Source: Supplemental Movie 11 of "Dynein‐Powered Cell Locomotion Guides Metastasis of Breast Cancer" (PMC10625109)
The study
The authors grow human breast cancer cells on printed collagen patterns and use drugs acting on myosin, dynein or kinesin-1 to ask how these motors contribute to cell shape and migration.

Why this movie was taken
It belongs to a test in which MDA-MB-231 cells pretreated with blebbistatin (inhibits non-muscle myosin II) are then also given kinesore (KS, activates kinesin-1). Cells sit on a rhomboid grid of 1 µm wide collagen-1 lanes, 15 µm pitch, crossing at 22°, on polyacrylamide gel. Left: soft gel (8.6 kPa); right: rigid gel (55 kPa). Top: +Blebb; bottom: +Blebb+KS. Each condition has a wider panel with the computed track of one cell's centroid (yellow) and a zoom-in that keeps that centroid stationary. Transmitted-light images (phase contrast according to the methods), no fluorescent marker. One frame is 1 min; no clock is printed. Black scale bars have no printed length; the caption available for this movie is cut off before giving it.

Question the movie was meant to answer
How do the shape and movement of blebbistatin-treated cells compare with and without kinesore, on soft and rigid grids?

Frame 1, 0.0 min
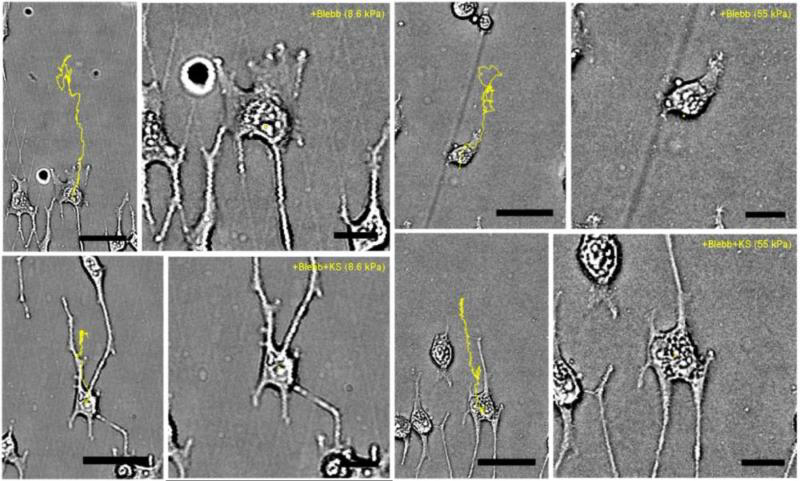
MDA-MB-231 cells crawl here by gripping 1 µm collagen lanes through integrins, while the gel between lanes offers little adhesion. Actin polymerization extends processes along the lanes, and myosin II normally pulls on the actin cortex and adhesions, keeping the body compact and retracting the rear. Blebbistatin removes much of that contractility, so microtubules and their motors should weigh more heavily on shape. Kinesin-1 carries cargo and can slide microtubules; in other cells kinesore triggers it to remodel the microtubule network into loops and bundles. The test is whether activating it alters shape and movement when myosin is weak, on soft and stiff supports.

All four tracked cells are already in drug, so there is no untreated baseline. Three look dendritic: granular bodies give off thin, sometimes branched processes, as expected when retraction is impaired. The blebbistatin-only cell on soft gel has one long tail and, opposite it, a thin fingered lamella, with concave edges between fingers suggesting residual cortical tension spanning the lanes. Its counterpart on rigid gel is compact, with one short, broad protrusion. Both kinesore cells sit among several long processes, but some of these run to neighbours, at least two on soft gel, so they cannot all be credited to the tracked cell. Each cell sits at one end of its already drawn track, so speed and persistence remain to be seen.

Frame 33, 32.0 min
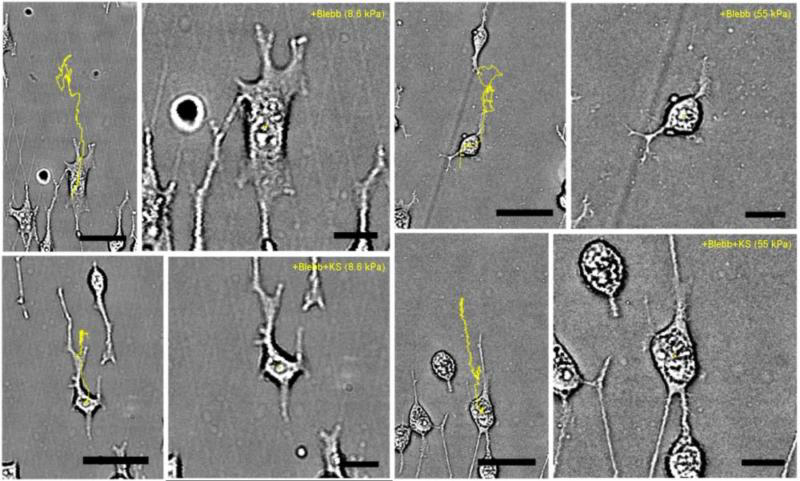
The blebbistatin-only cells keep building new protrusions. On soft gel, the cell spreads thin lamellae at both ends, with fingers gripping lanes and concave webs between them, while its rounded body elongates and advances modestly toward the broader front. That fits actin-driven extension that weak contractility does not confine to one pole. On rigid gel, the cell grows a branched process opposite its first protrusion, which thins; the body rounds up and shifts little.

The kinesore cells stay nearly in place. On soft gel, two long links to neighbours separate, one within 5 min and the other between about 11 and 14 min, leaving a forked tip on the neighbour's side. The body is now small and angular. Retraction therefore persists, probably through residual myosin, elastic recoil or microtubule motors. On rigid gel, the body narrows as a neighbour's body moves up along one rear process. One cell per condition cannot establish a kinesore effect.

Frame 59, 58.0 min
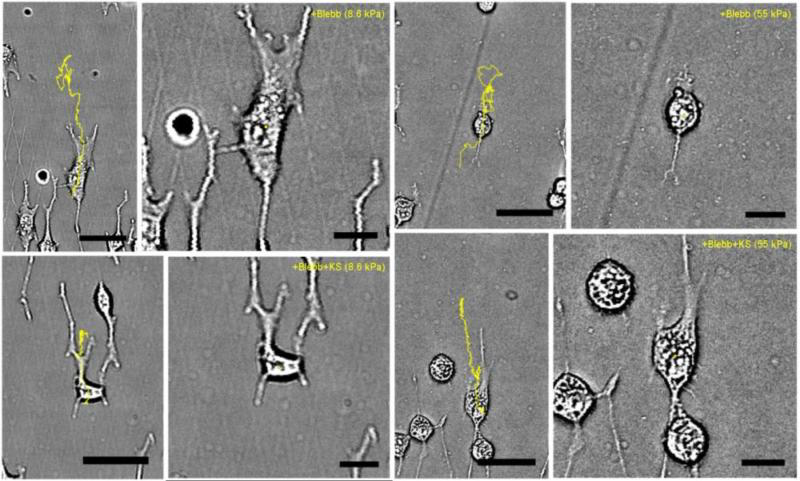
The blebbistatin-only cells now resolve their competing protrusions. On soft gel, the front fingers lengthen while the opposite lamella collapses into one thin tail, turning the cell into a spindle; polarity can therefore emerge despite weakened myosin, probably as actin-driven extension outcompetes poorly held edges. On rigid gel, the cell withdraws its branched process by 41 min and its body shifts away from that side. A thin process then regrows at the rear, forked by 58 min. Retraction here is fast, so residual myosin, elastic tension after adhesion release or dynein remain candidates.

With kinesore on soft gel, the body stretches into a concave-sided bar between neighbouring lanes, with processes at its corners, and a neighbour's process reaches one corner by about 54–58 min. Adhesions pulling in opposing directions would explain its small displacement. On rigid gel, the cell builds a second front process that widens into a lamella, but its body advances little. A nearby cell loses its process and rounds up, so kinesore-treated cells do not all remain extended.

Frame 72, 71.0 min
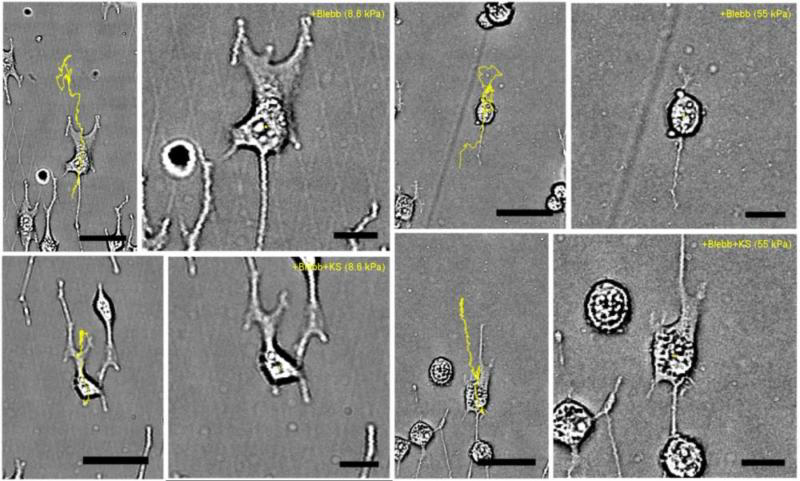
The blebbistatin-only cells now turn polarity into movement on both gels. On soft gel, the rear cytoplasm empties into the body within a few minutes, leaving a sharply set thin tail, while the body moves toward a forked front whose fingertips advance less. The lamella between the fingers keeps a concave edge, as expected if tension spans two gripped lanes. A side process shortens away from a neighbour's branch. The body can therefore follow its front with weak myosin; residual contractility, cortical elasticity or microtubule motors could pull it. On rigid gel, the body moves just as far, more than half a body length in 13 min, and its rear process stretches by about the same amount, its tip apparently anchored.

With kinesore on soft gel, the bar loses one lower process by about 69 min and becomes a slanted, angular body, shifting slowly toward its fork. On rigid gel, the cell broadens, edges forward and draws out its neighbour link into a long tether. Small spikes appear at its rear corners, so detachment there lags behind body advance.

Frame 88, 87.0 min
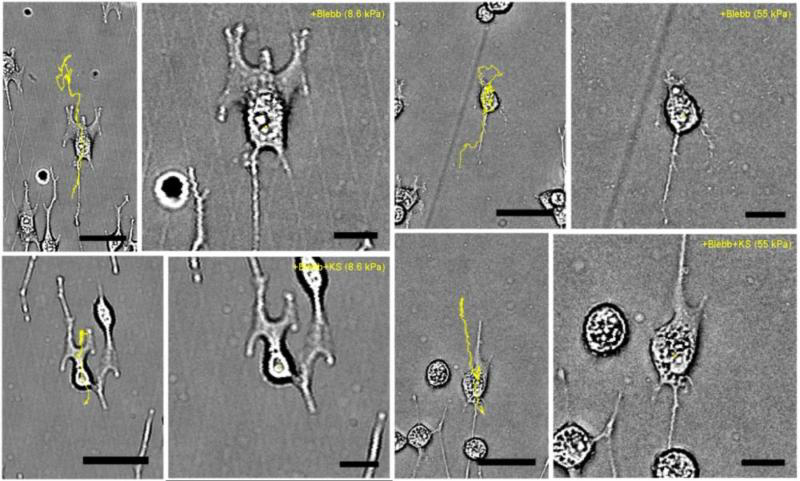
The blebbistatin-only cell on soft gel clears its rear corners while its body keeps advancing. One corner first sharpens, then by 79 min the body pulls out of it, leaving a thin finger that is largely withdrawn into the tail base by 87 min; the opposite corner narrows to a spike. This fits adhesions failing one by one while the cortex recoils, with weak residual contractility or microtubule motors possibly helping. A third finger grows from the concave front edge, showing continued actin-driven extension, and the body gains on the slower fingertips.

On rigid gel, the blebbistatin-only cell rounds and shifts sideways, then moves forward and becomes pear-shaped. The thin side process seen late could be a new filopodium or a retraction fibre.

With kinesore on soft gel, the body withdraws its lower corner and becomes a teardrop beneath its fork, advancing at roughly half the pace of the blebbistatin-only cell. Its remaining corner process, which it had before the neighbour's branch arrived, now runs on continuously with that branch, so the two cells share one gripped foot. On rigid gel, the cell tapers into its front lamella and edges forward.

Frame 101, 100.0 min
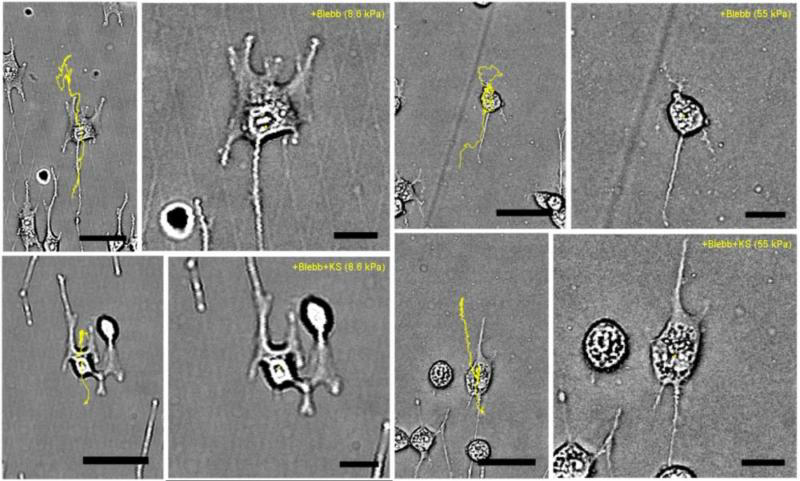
The blebbistatin-only cell on soft gel pulls its body up into the base of its front fork, becoming short and broad across its lanes. Its body gains on fingertips that barely advance, while the middle finger shortens. A side finger that pointed back from the front now trails from a rear corner, so the cell is probably moving past a gripped site. The rear edge stays concave between tail and spike, consistent with residual tension. On rigid gel, the blebbistatin-only cell rounds slightly and hardly travels, though thin front processes extend.

With kinesore on soft gel, the teardrop body moves up against its fork almost as far as the blebbistatin-only soft-gel cell moves in the same 13 min, and regains corners by about 94 min, probably through renewed pulling by several adhesions. Kinesore therefore does not prevent a body from following its front. Its neighbour loses its upper process, rounds at that end and moves toward its lower lamella, while the shared foot becomes forked. Rear retraction and body movement therefore persist under both drugs. On rigid gel, the body broadens and edges into its front lamella, leaving a longer rear spike, again suggesting detachment lags behind advance.

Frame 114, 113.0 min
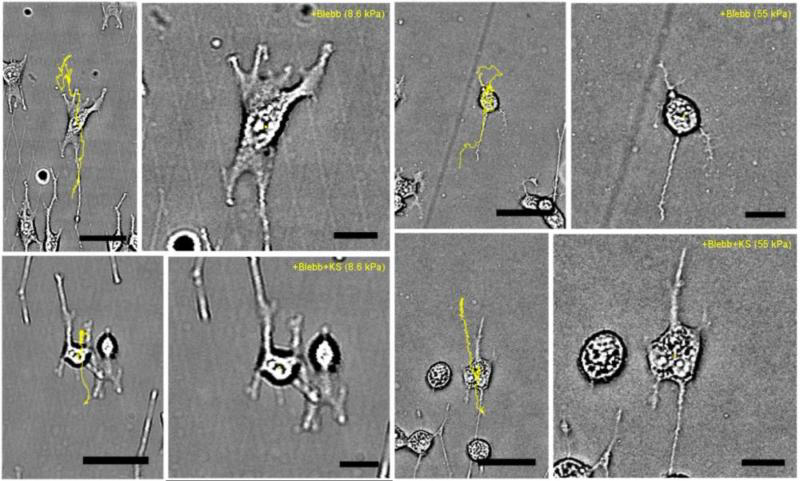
The blebbistatin-only cell on soft gel clears another rear corner and realigns its body along a diagonal between lanes. The spike beside the tail draws out sideways by 104 min and merges into a smooth edge by 109 min; the body then elongates toward one front finger, which broadens into an arm. Behind it, a thin web stretches between tail and trailing finger, its concave edge fitting tension between gripped sites. Unequal adhesion, more than loss of polarity, probably steers this turn. On rigid gel, the blebbistatin-only cell stays rounded and barely moves, although its branched side process lengthens. That favours a new protrusion over the retraction fibre I considered earlier.

With kinesore on soft gel, the body advances into its fork and flattens into a cup, while its lower link stretches. The neighbour rounds and travels the opposite way, toward its forked feet, so kinesore imposes no common direction. On rigid gel, the body fills its lamella's base and broadens, leaving a thinner front process, and keeps edging forward at its earlier slow pace.

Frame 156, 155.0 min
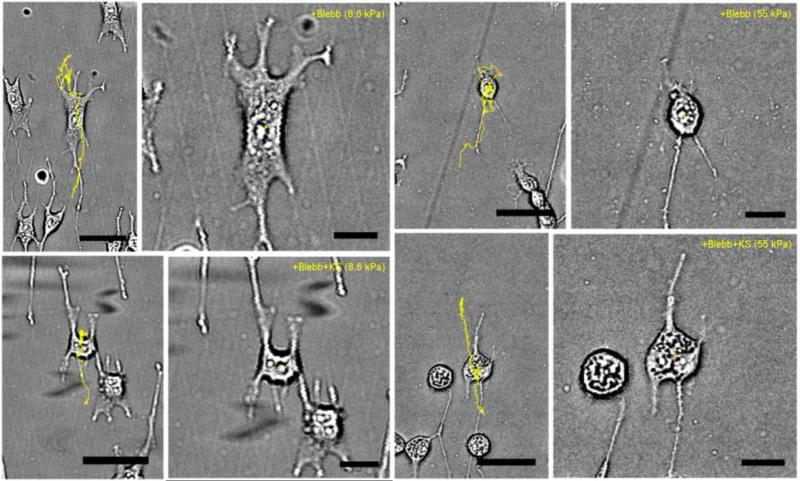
The blebbistatin-only cell on soft gel pauses its advance and swings from the diagonal back along the lanes. Granular cytoplasm spreads into its rear web until about 148 min, then that web collapses into a narrow tail with side spikes by 155 min, while the front arm thins. The turn I emphasised was therefore transient: opposing adhesions hold the body until a rear grip fails, probably followed by elastic recoil. On rigid gel, the blebbistatin-only cell edges forward, and its branched side process becomes a thin, straight strand, suggesting tension on an anchored tip.

With kinesore on soft gel, the body keeps its concave sides between forked corners and barely moves, as balanced pulling would predict. Its neighbour moves into its forked feet, trailing upper fibres, and from about 141 min carries rounded bulges resembling blebs; these could reflect residual cortical pressure. The link between the two straightens. On rigid gel, the body edges forward, drawing into a wedge at its front process and thinning the rear one.

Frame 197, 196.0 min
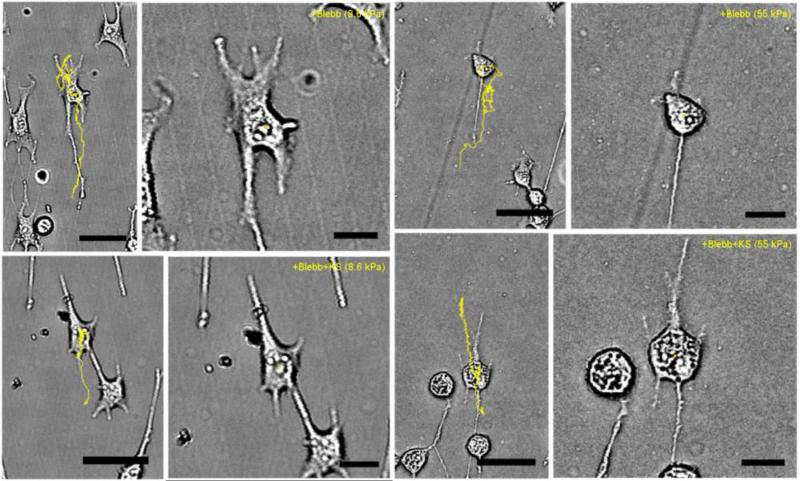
The blebbistatin-only cell on soft gel ends its pause and advances about one body length, mostly from 160 min, while reorganising which grips hold it. Its rear web empties into the tail by 169 min and the body becomes compact at the fork base. It then leans toward the side arm while a new finger grows from a rear corner, before that arm collapses to a stub between 192 and 196 min. Such abrupt loss fits adhesion failure followed by elastic recoil, with residual myosin or dynein possibly helping. On rigid gel, the side strand of the blebbistatin-only cell bends and retracts to a stub by about 163 min, and the cell moves forward, ending as a wedge trailing one stretched process. It was already advancing before that release, which may have eased the movement but did not start it.

With kinesore on soft gel, the body shortens its lower processes, shifts into its long upper process and lengthens along the axis shared with the neighbour link. The neighbour flattens and regains angular corners, so its rounded bulges were transient. Dark clumps drift in from about 155 min and one lodges on the upper process by 196 min; this is foreign material, possibly precipitated drug. On rigid gel, the body rounds and slips back by about a quarter of a body length while its front process splits at the base, so protrusion continues as the body loses ground.

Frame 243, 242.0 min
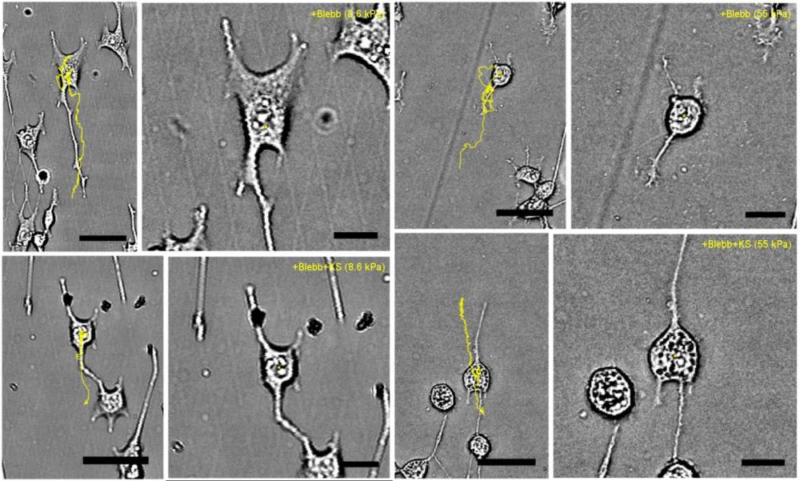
The blebbistatin-only cell on soft gel turns cytoplasm back into its front. Its side stub is gone by 204 min, and its rear finger lengthens and thins into a straight strand by 219 min, then collapses to a short spike by 227 min. As this grip is lost, the body advances, its middle front finger merges into a broad granular lamella, and a concave edge hangs between two gripped fingers. Stretching then abrupt loss fits adhesion failure with elastic recoil. On rigid gel, the long rear process releases and shortens from about 219 min, leaving a small branched tip; the body rounds, shifts sideways and slips back somewhat while a thin front process grows. Losing a rear anchor therefore does not by itself drive advance.

With kinesore on soft gel, the body loses its lower corners and tapers into the neighbour link, which bends by 242 min, probably through slackening or a local grip. A dark clump stays stuck on its upper process. On rigid gel, the split front process becomes one tapered process and the upper side spikes shrink, with almost no movement.

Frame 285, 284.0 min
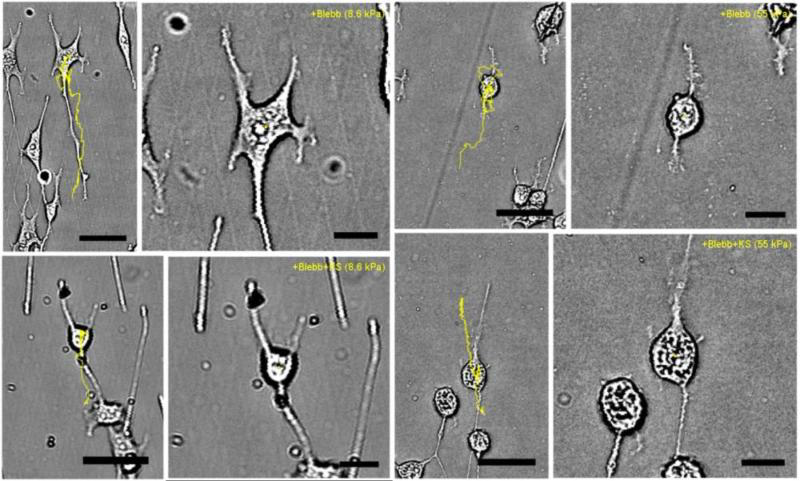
The blebbistatin-only cell on soft gel keeps advancing, slows from about 263 min and stops near 278 min, about one body length ahead. Its body moves up into the granular front lamella, whose concave edge advances less, so cytoplasm fills territory already gripped by the two front fingers. Meanwhile, a spike on its tail spreads into a small triangular lamella that stays in place as the body leaves it, then narrows back into the tail by 270 min. Rear membrane can therefore still protrude, probably through actin assembly. The cell ends star-shaped with a branched side arm; competing grips probably explain the stop.

On rigid gel, the blebbistatin-only cell tries a long side process around 263–270 min and loses it by 277 min. Its body slips back over earlier ground with a thin process at each pole: active protrusion without lasting polarity.

With kinesore on soft gel, the neighbour link straightens as the neighbour moves away, supporting the slackening I suggested for its bend; the body stays nearly in place, and more dark clumps stick to the link. On rigid gel, the cell withdraws its rear side spikes and becomes ovoid, with hardly any advance.

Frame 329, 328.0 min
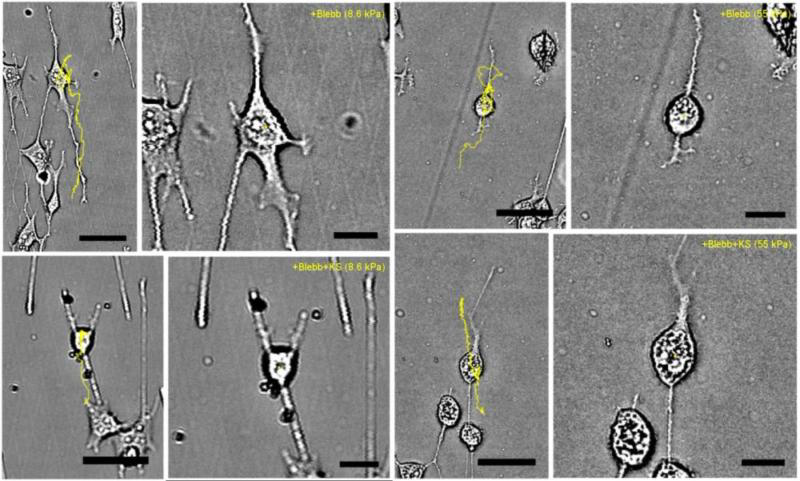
The blebbistatin-only cell on soft gel reverses, losing its front fork before it protrudes from its tail. The body starts to slide back by about 284 min, one front finger collapses to a bump by 291 min and a smooth edge by 299 min, and the other stretches into a long tether. A neighbour's thin process reaches a rear corner by about 299–306 min. Only from about 306 min does a spike on the tail broaden into a pale lamella, while the side arm loses its branches and the body, by 328 min, has retreated nearly a body length. Loss of the front grip therefore comes first, and the new rear protrusion, probably built by local actin assembly, sustains rather than starts the reversal; pulling through the contact could also contribute.

On rigid gel, the blebbistatin-only cell also keeps backing up, by most of a body length. Its fading rear foot regrows as a branched fan from about 306 min while the opposite process stretches.

With kinesore on soft gel, the body stays between opposing grips as its link straightens further. On rigid gel, the body inches forward, its front process kinks and the last side spikes vanish: shape changes with little translocation.

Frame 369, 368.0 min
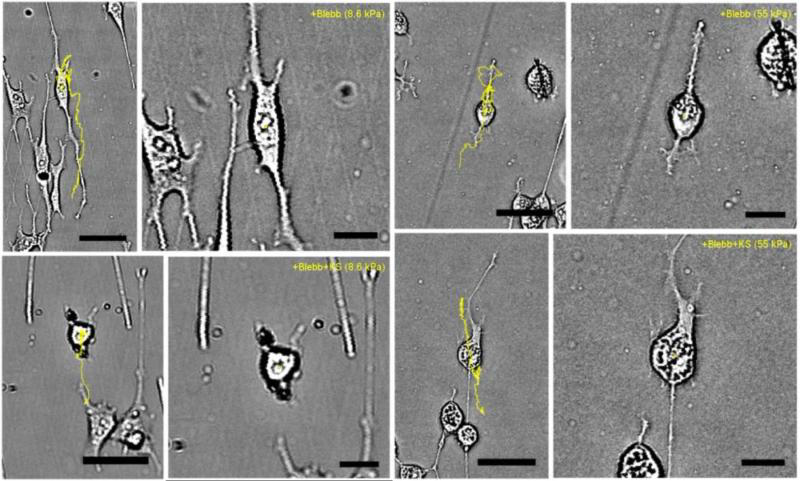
The blebbistatin-only cell on soft gel continues its reversal and becomes a spindle along the lanes. Its branched side arm is gone by 335 min, the former tail extends and thickens, and the body follows, regaining speed from about 355 min once fewer grips compete. The neighbour's process parts from the rear corner at about 358 min, leaving a faint strand, yet the body keeps going for some 10 min. Pulling through that contact is therefore less likely to be essential than I allowed. On rigid gel, the blebbistatin-only cell creeps toward its branched fan while the opposite process stays anchored.

With kinesore on soft gel, the neighbour link gives way between about 357 and 363 min and its remnant is drawn into the body by 368 min. The body rounds and drifts slowly toward its fork, while one fork process, capped by the dark clump stuck to it, shortens. Release of opposing tension fits, with elastic recoil more likely in the link than in the slow body; losing the link yields collapse more than migration. On rigid gel, the front process broadens into a forked lamella, side spikes reappear, and the body advances by about half a body length, so protrusion and slow translocation resume together.

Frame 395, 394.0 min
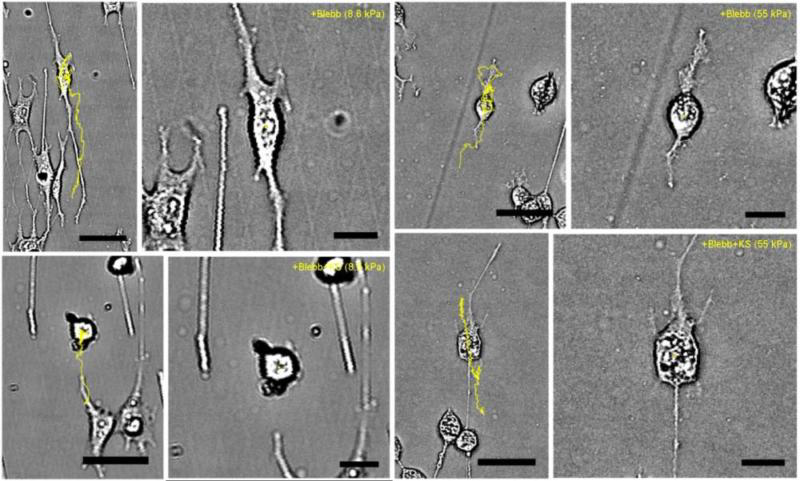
The blebbistatin-only cell on soft gel gives up its reversal and backs toward its former tail from about 370 min. Granular cytoplasm broadens the web beside the trailing tether as the body draws out of its new front, leaving a thin process with short spikes. The last faint strands to the neighbour persist until about 378–381 min, after the turn, so their loss did not trigger it; loss of the thicker contact some 12 min before the turn could have contributed. On rigid gel, the blebbistatin-only cell switches too: its fan narrows to one process while the opposite process thickens into a granular lamella and the body shifts that way. Both cells keep trading dominance between poles, probably through changing adhesion and actin assembly.

With kinesore on soft gel, the body withdraws its side process and stays rounded, moving little. The dark lumps at its edge are the clumps that had stuck to its processes, gathered against the body as these shortened, not blebs. Another rounded cell advances along a nearby process. On rigid gel, the body moves modestly into its front lamella and becomes boxy, its corners probably pulled between lane grips as the rear tether persists.

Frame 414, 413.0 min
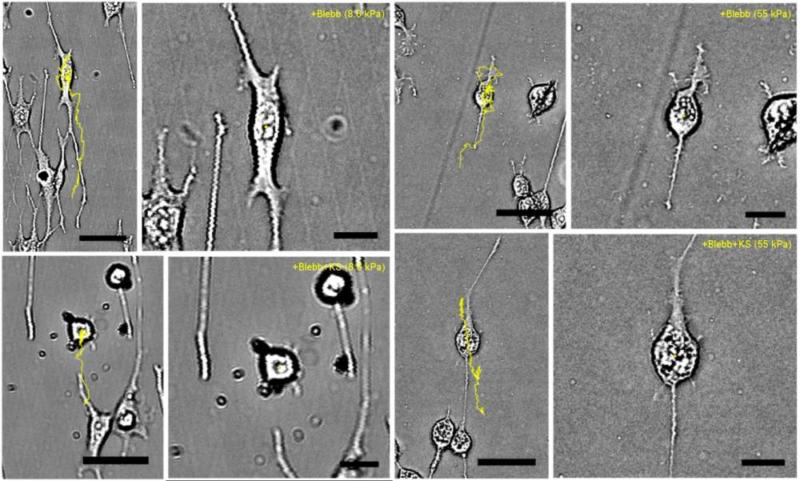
The blebbistatin-only cell on rigid gel turns its renewed polarity into movement: the body advances into the granular lamella, which narrows to a branched process. The opposite process lengthens and thins while its tip stays nearly in place, so the advancing body is stretching an anchored rear rather than growing a second front. On soft gel, the blebbistatin-only cell instead extends from its other pole as well. A spike there lengthens until about 404 min, then a web fills in beside it, making a long spindle with flared ends. The body shifts only slightly, as expected when opposing grips share the load.

With kinesore on soft gel, the cell stays compact and does not travel, with clumps still stuck to its edge. The rounded cell nearby advances along its process while that process's far end holds, so rounding under both drugs does not abolish translocation. On rigid gel, the cell loses its front side spikes and its boxy body becomes ovoid with only a slight advance. Corners disappearing along with the spikes supports my suggestion that lateral grips held that shape.

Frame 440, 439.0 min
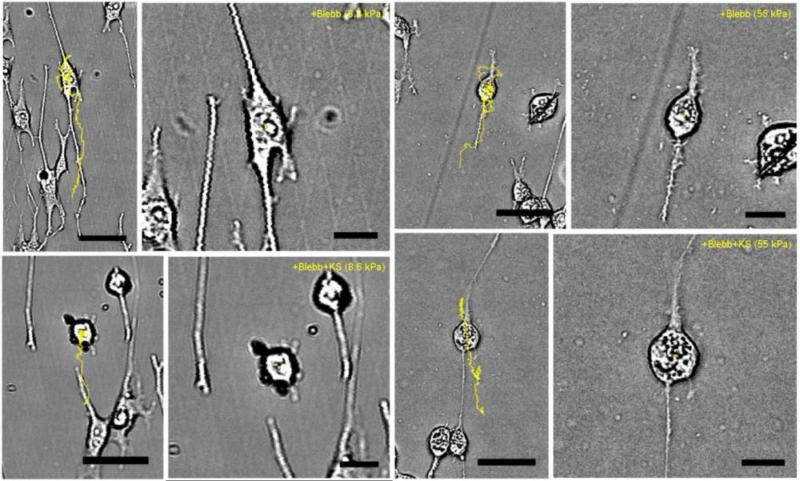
The blebbistatin-only cell on soft gel breaks its recent symmetry: the body moves toward the web it built last interval, while the opposite end loses its flare and becomes a smooth, tapered tail by about 422 min. Meanwhile a flank bud lengthens, forks by 430 min and faces the same way. The web then narrows to a thin process, leaving a concave edge between it and the side arm. Local actin assembly therefore probably adds a grip beside the leading end, and residual tension probably spans the two.

On rigid gel, the blebbistatin-only cell edges forward, its front process losing branches. Its rear tip stays put as the stretched rear process turns spiky, from small filopodia or retraction fibres.

With kinesore on soft gel, the compact, clump-bearing cell still barely moves, but nearby processes lengthen and branch, so protrusion is not generally blocked. On rigid gel, the front lamella narrows and the body rounds with only a slight advance, probably as its spread front loses adhesion.

